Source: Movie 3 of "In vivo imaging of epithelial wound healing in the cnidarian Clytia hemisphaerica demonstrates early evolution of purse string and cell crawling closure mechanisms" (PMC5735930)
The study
The authors wound the single layer of flat, transparent epithelial cells covering the exumbrella (upper bell surface) of living 2–3 week old medusae, by handling or by gentle abrasion with a pulled glass pipette, and film the wound afterwards. Beneath the cells lie a basement membrane and the mesoglea (jelly). Animals are relaxed in tricaine and mounted under a cover slip.

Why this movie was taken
To follow individual cells at and behind the wound edge. It is a single DIC view with no fluorescent marker and no drug treatment mentioned. Coloured dots mark individual nuclei tracked by hand in FIJI, and the coloured lines are their tracks; the colours only tell cells apart. The yellow dot marks an imperfection in the mesoglea, used as a reference point to check for specimen drift. Frames are 12–13 s apart, for about 16 min; no clock is printed. Scale bar 50 µm.

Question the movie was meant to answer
Do cells at the wound edge and further back change position over time, and if so, how do their paths compare?

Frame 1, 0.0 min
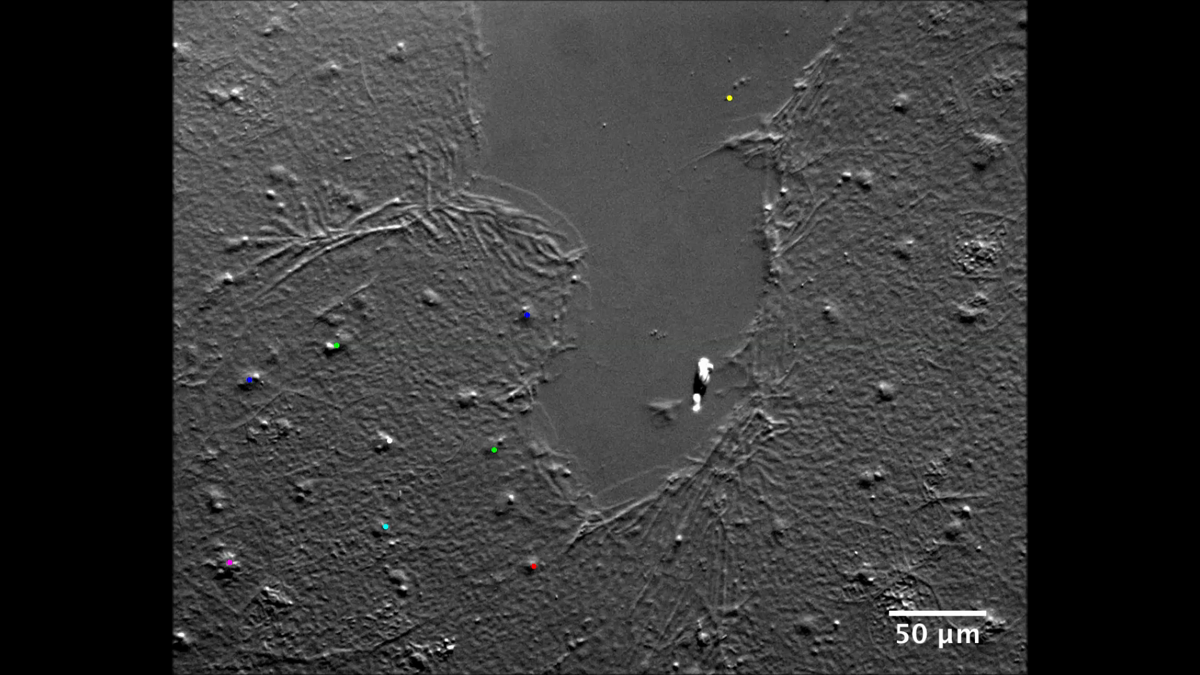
The exumbrella is covered by one layer of very flat epithelial cells lying on a basement membrane over the acellular mesoglea. Normally the cells tile the surface as a continuous, transparent sheet. Here the sheet has been breached, exposing a smooth gap roughly 100–180 µm wide, while the textured epithelium with its scattered nuclei persists around it. A small flat remnant with drawn-out corners, probably a torn-off cell or piece of one, lies alone on the matrix beside a bright lump of debris near the lower corner.

The margin already looks active. Along the left lobe and in the lower corner, marginal cells appear to have spread thin lamellae over the bare substrate. One still frame cannot show whether these are advancing. The opposite margin is drawn into a point that continues as a thin straight line over the matrix. Folds bunch along the upper left lobe, and ridges fan back from the lower and right edges, probably reflecting tension or buckling; DIC cannot reveal any actin cable.

In other epithelia, gaps close by lamellipodial crawling, by contraction of a marginal actomyosin cable, or by both. Tracked nuclei lie from about 25 µm to more than 150 µm behind the edge, so their paths can test whether only marginal cells move or rear cells follow. The mesogleal mark in the gap is meant to separate true migration from drift.

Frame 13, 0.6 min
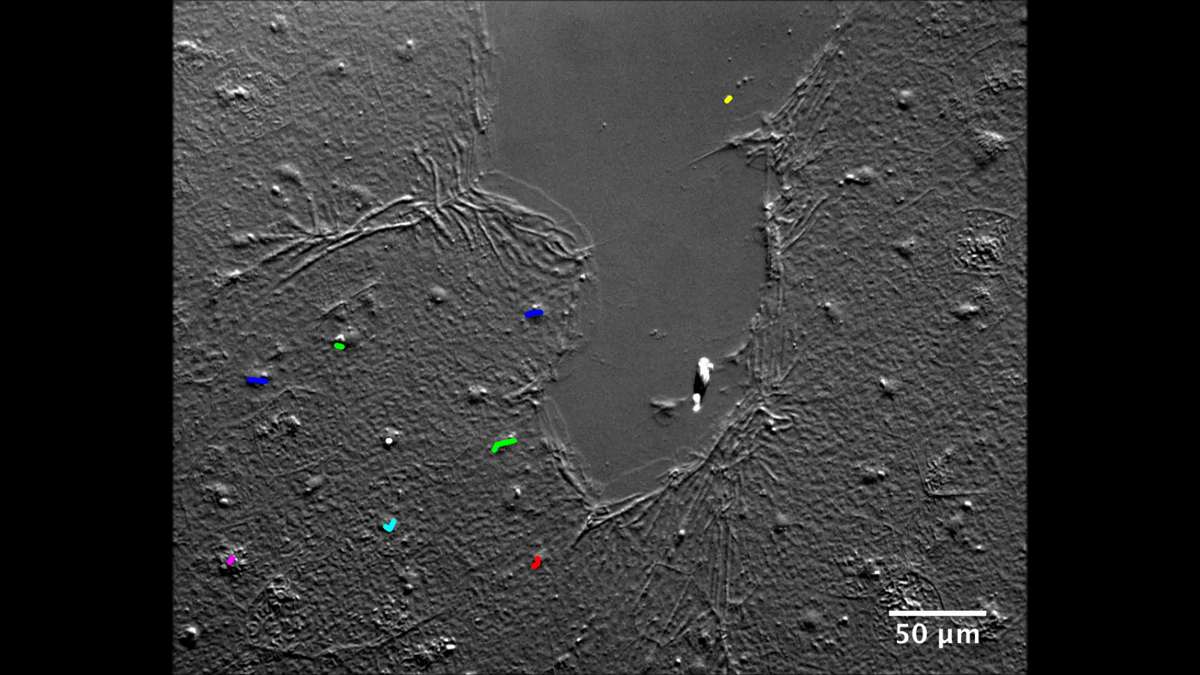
The epithelium on the lobed side of the wound is moving into the gap as a connected sheet. Most nuclei there, tracked and untracked, shift roughly 3.5–5.5 µm toward the opening in about half a minute, and the lobe's margin and thin lamella advance by a similar amount. The mesogleal mark and the debris in the gap stay put, so this is tissue sliding over its substrate rather than specimen drift.

Nuclei more than 100 µm back are already moving, which argues against only edge cells migrating. Junctions probably transmit pull from spreading marginal cells backward, although rear cells could also be crawling actively, or the sheet could be relaxing elastically. The longest steps, in one near-edge and one rear cell, partly reflect hand placement of the marks, so they are weak evidence for speed differences.

The opposite epithelium moves less and differently: its nuclei slip only about 1–3 µm, almost entirely along the wound, and its ridges persist. Closure across the gap is therefore asymmetric so far, perhaps because that side adheres more tightly or is held under tension.

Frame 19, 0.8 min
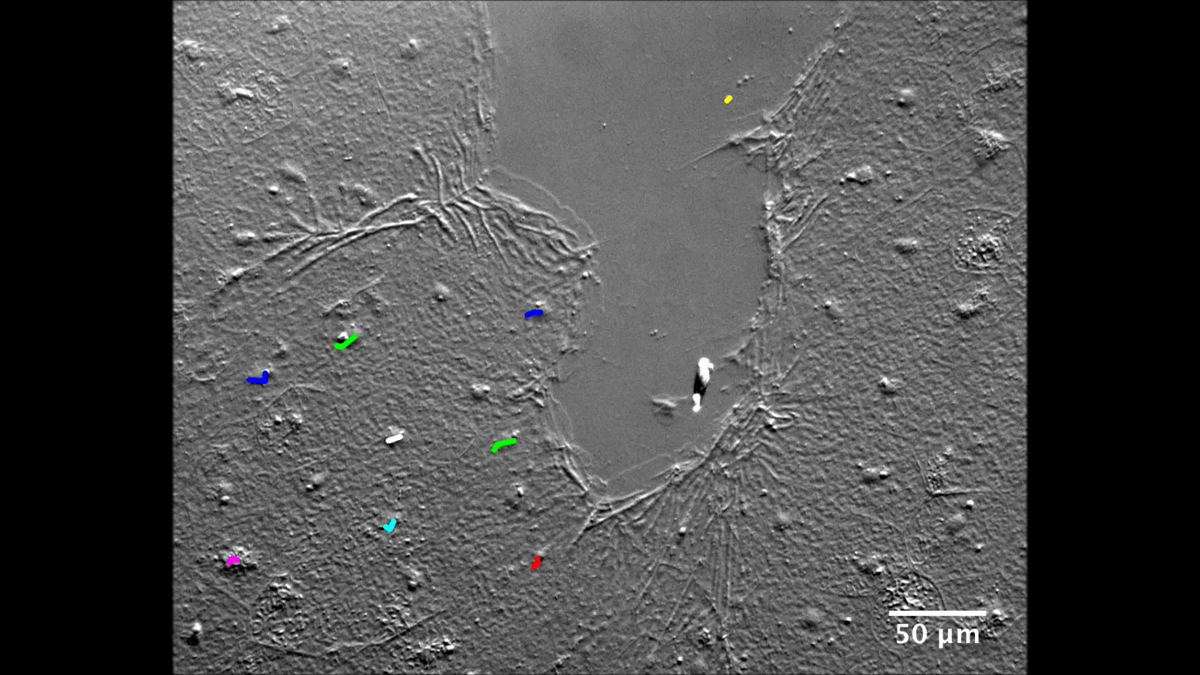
The left-hand epithelium keeps gliding into the gap as one coherent sheet. In this single time step, untracked nuclei near the margin and more than 100 µm behind it all shift about 1–2.5 µm in roughly the same direction, toward the opening and slightly toward the fold. The lobe's tip creeps forward by a comparable amount, while the mesogleal mark stays put. Because nuclei largely keep their spacing, neighbours are probably still joined and sharing the load. This fits pull transmitted from the edge, but crawling by rear cells or elastic recoil remains possible.

Several rear tracks lengthen while near-edge ones do not, yet this does not show rear cells outrunning the front. The rear cell with the longest new segment has a nucleus that moves only about as far as its untracked neighbours, so the marks are unreliable over such short steps.

The opposite nuclei shift by at most about 1 µm, along their margin rather than into the gap, and its ridges are unchanged, so closure stays one-sided.

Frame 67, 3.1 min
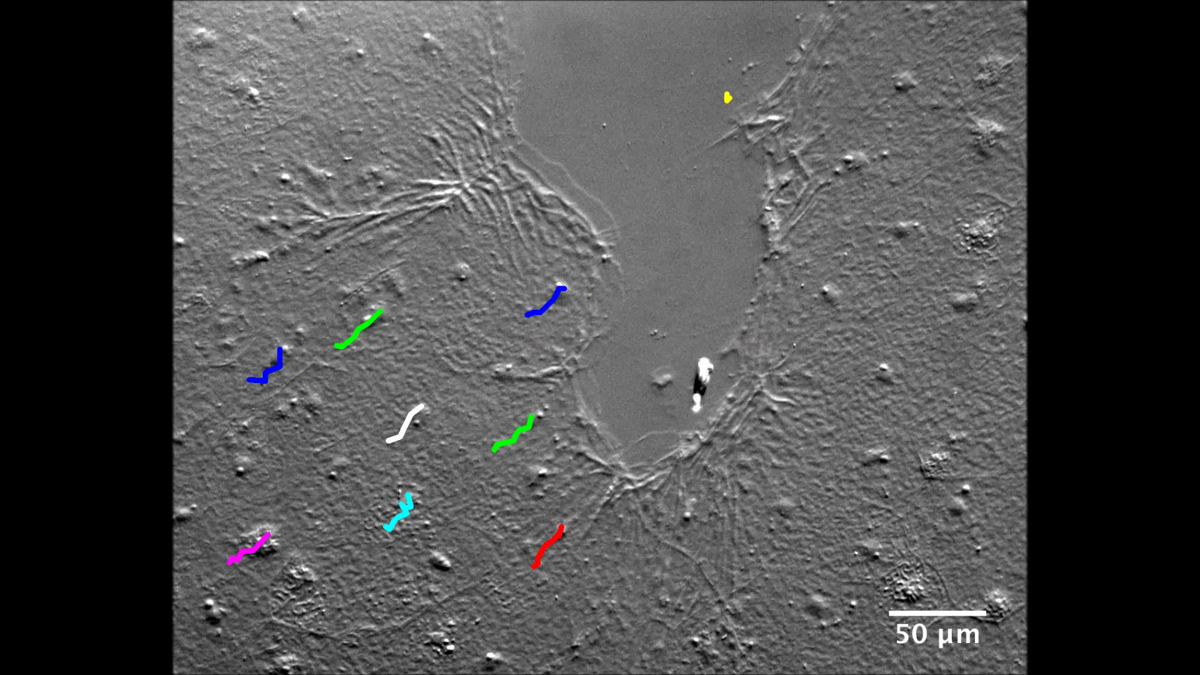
The epithelium on the lobed side keeps closing in as a cohesive sheet. Over 2.3 min most of its nuclei travel roughly 13–17 µm (about 6–7 µm/min), while the mesogleal mark and the debris stay put. Near-edge and rear cells follow nearly parallel paths of similar length, and untracked neighbours do the same, so rear cells are keeping pace. The thin lamella stays ahead of the advancing margin, consistent with marginal crawling pulling followers through their junctions, although rear cells could be crawling too. The pace eases only slightly from the opening steps, which makes simple elastic recoil less likely.

The paths run obliquely, partly along the wound. Cells below the large fold move toward it faster than those beyond it (about 14 against 9 µm), so the fold probably absorbs compressed sheet as its ridges regroup. The wound's lower corner also advances by about 15 µm, shortening the gap. The isolated remnant on the matrix draws in its corners and shifts roughly 15 µm along the wound while the debris beside it does not move, so it is probably alive or being pulled by a strand.

The opposite nuclei slide about 5–9 µm, mostly parallel to their margin, so closure across the gap still comes mainly from the lobed side.

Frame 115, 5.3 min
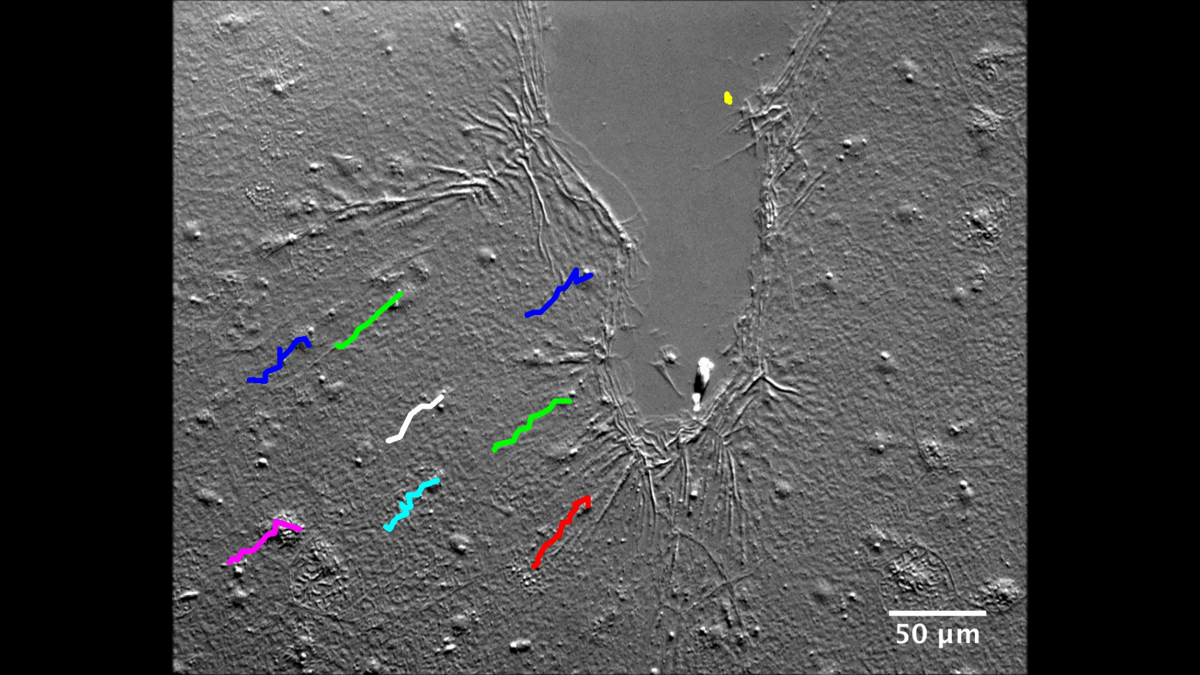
The lobed-side epithelium keeps closing in as a joined sheet. Its nuclei travel roughly 12–19 µm in 2.2 min, while the mesogleal mark stays put. The advance is uneven: it eases at first, then surges for a few steps near 4.6 min. The opposite epithelium gives a small nudge in the same direction at the surge, so part of it may be the specimen shifting rather than faster migration.

Paths stay nearly parallel but now bend more directly into the gap. One near-edge cell by the lower corner gains about 19 µm against roughly 12–16 µm for the others, near and far, so any lead at the front is slight and rear crawling remains possible. Epithelium beyond the large fold now keeps pace at about 15 µm, so the speed difference across the fold has largely disappeared and the fold travels with the sheet.

Around the lower corner, the margin thickens and sharper ridges radiate back. The shrinking perimeter probably compresses cells along the edge; a contracting actomyosin cable could contribute but cannot be seen. Lamella persists ahead of the lobe. The isolated remnant throws out thin processes, one reaching toward the debris, and moves further along the wound, as an attached cell fragment might. Opposite nuclei again slide mostly along their margin, by about 5–7 µm, so closure remains lopsided.

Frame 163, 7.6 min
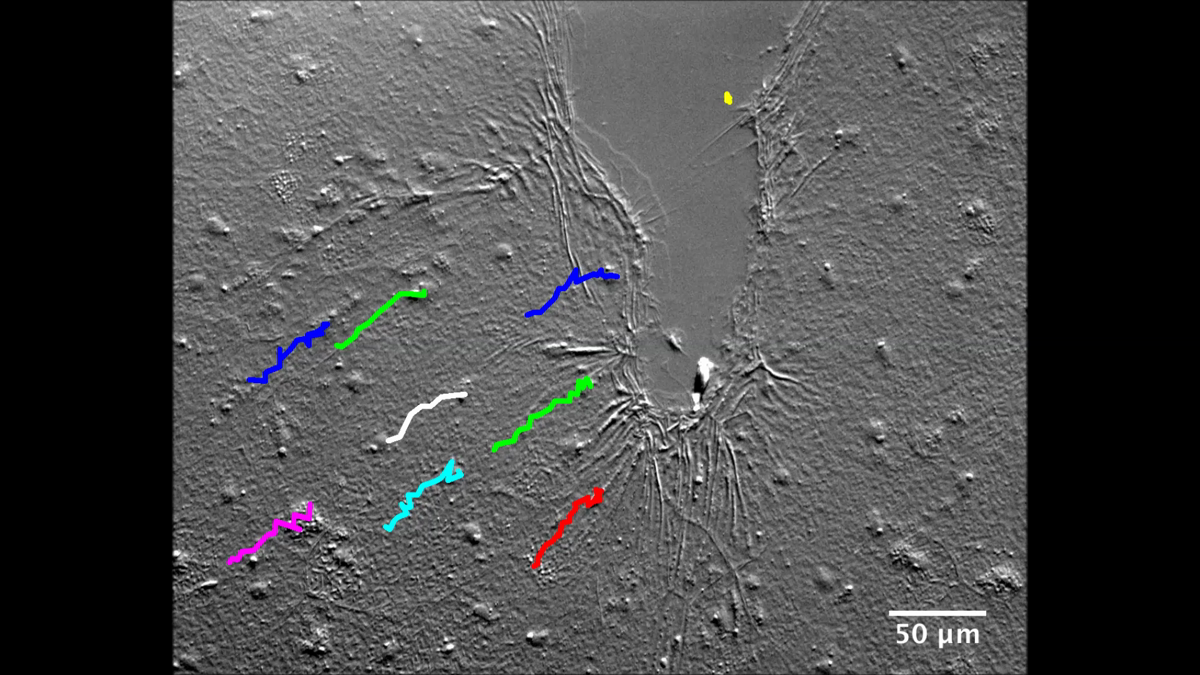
The lobed-side epithelium is still advancing as a joined sheet, but below the large fold it has slowed. Untracked nuclei there gain about 9–13 µm in 2.3 min, down from 14–16 µm, while the mesogleal mark stays put. The near-edge cell closest to the lower corner gains least, about 7 µm, so near-edge cells hold no lead. Rear cells keep pace, as expected if load is shared across junctions, though crawling throughout the sheet would look similar.

Cells beyond the fold keep moving at about 14 µm and drift slightly away from those below it. The fold flattens, so it is probably releasing the slack it had gathered. Near the lower corner, radial ridges sharpen as the perimeter shrinks, consistent with crowding at the margin.

The isolated remnant compacts into a thicker lump, and the lobed margin's thin processes now reach it, so the advancing sheet appears to be capturing it.

The opposite nuclei move no faster, about 5–7 µm, but the upper ones now turn partly into the gap, by 2–3 µm. The thin straight lines from that margin have lengthened across the bare matrix toward the lobe, perhaps as stretched strands, lamellar folds or substrate wrinkles under traction.

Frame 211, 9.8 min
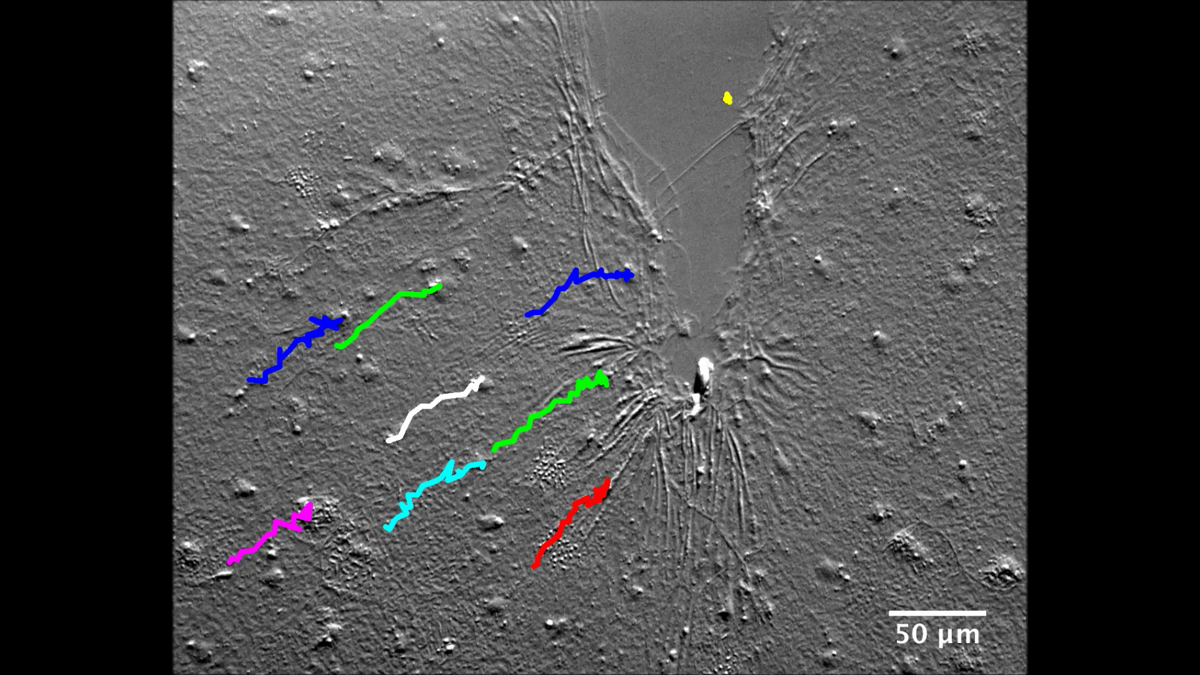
The lobed-side epithelium keeps advancing as a joined sheet, but slowing now extends slightly beyond the large fold. Most nuclei there gain about 6–10 µm in 2.2 min, and untracked cells past the fold about 12 µm, while the mesogleal mark holds still. Near-edge cells gain about 6–9 µm and show no lead over rear cells. One far-rear track hardly lengthens, but its untracked neighbours move on, so the mark probably lags.

The main change is at the lower corner, where the wound is being pinched in two. The lobed margin now carries the captured remnant at its front, and the opposite margin advances toward it by up to about 15 µm, so the two almost touch just above the debris and nearly enclose a pocket some 30 µm across. Ridges fan around both sides, as expected if a shortening perimeter gathers the sheet; the resulting crowding could resist further advance.

Farther back, opposite nuclei shift only about 4–6 µm, mostly along the wound. The straight lines now span the gap from the opposite margin to the lobe's lamella. Substrate wrinkles under traction could look like this, but so could strands stretched between the margins.

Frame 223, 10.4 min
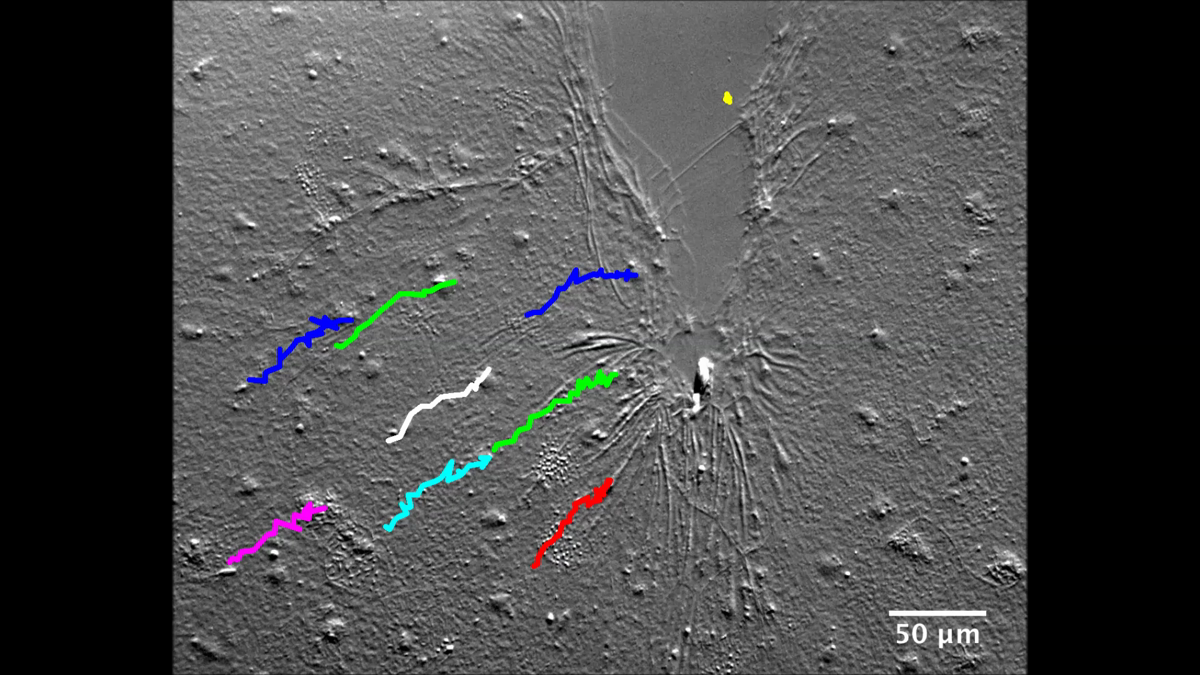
The two margins now appear to meet just above the debris, with the captured remnant in the bridge. This closes off a small pocket of bare matrix, roughly 25–30 µm across, from the main gap and makes the junction the gap's new lower end. In other Clytia wounds, meeting of the lamellae is what ends migration locally and triggers contraction of the marginal actomyosin cable (PMC13329811); nothing here reports a cable directly.

Elsewhere the lobed-side epithelium still creeps into the gap as a joined sheet, with no clear further slowing. Untracked nuclei gain about 2–3 µm in roughly half a minute, the lobe's tip advances by a similar amount behind its thin lamella, and the mesogleal mark holds still.

Rear tracks lengthen more than near-edge ones, but some marks outrun the nuclei they follow, so this does not show rear cells pushing forward. The far-rear track that seemed stalled jumps about 7 µm, supporting the view that its mark had lagged. Cells beside the puckered corner move least, about 1.5 µm, perhaps because crowding or the new contact resists advance.

Opposite nuclei shift only about 1–2 µm, and the line across the gap stays in place as the lobe nears it.

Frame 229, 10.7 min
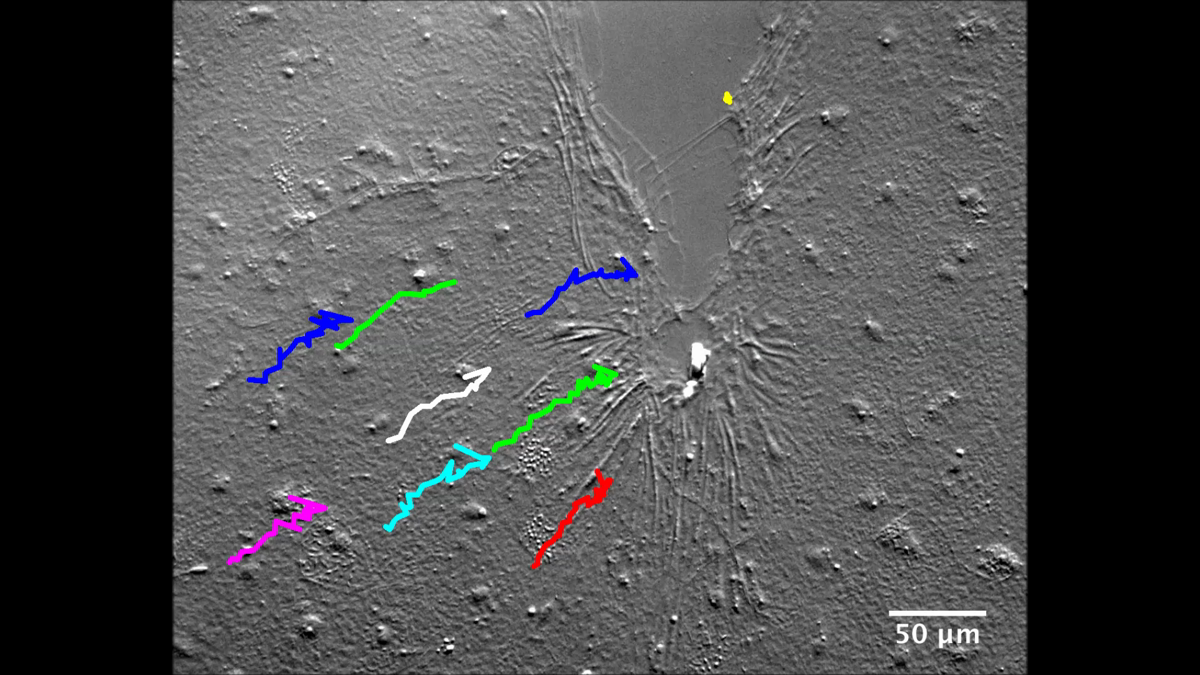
The lobed-side epithelium abruptly reverses within one time step. Nuclei shift about 9–14 µm away from the gap, far faster than their forward creep, and the newest track segments hook back. One rear track does not turn, although its nucleus clearly retreats, so its mark lags.

This is probably not cells crawling backward or the wound reopening. The opposite epithelium moves the same way by about 4–6 µm and the debris by about 7 µm, and the displacement falls off smoothly from one side to the other straight across the bare gap. The gap stays about as wide, and the bridge above the debris, the lamella and the line across the gap all survive. The tissue also softens in focus. A flexing or slipping of the whole specimen, perhaps from a residual muscle twitch, fits best.

The reference dot and pale specks beside it do not move at all. If they lie on the matrix, both sheets slid over it together; but the specks stay sharp as the tissue blurs, so they may lie outside the specimen's plane.

Displacement is greatest in the far rear and smaller toward the margin, so the sheet is slightly stretched while staying joined, and some elastic recoil could contribute. Tracks across this jump do not measure migration.

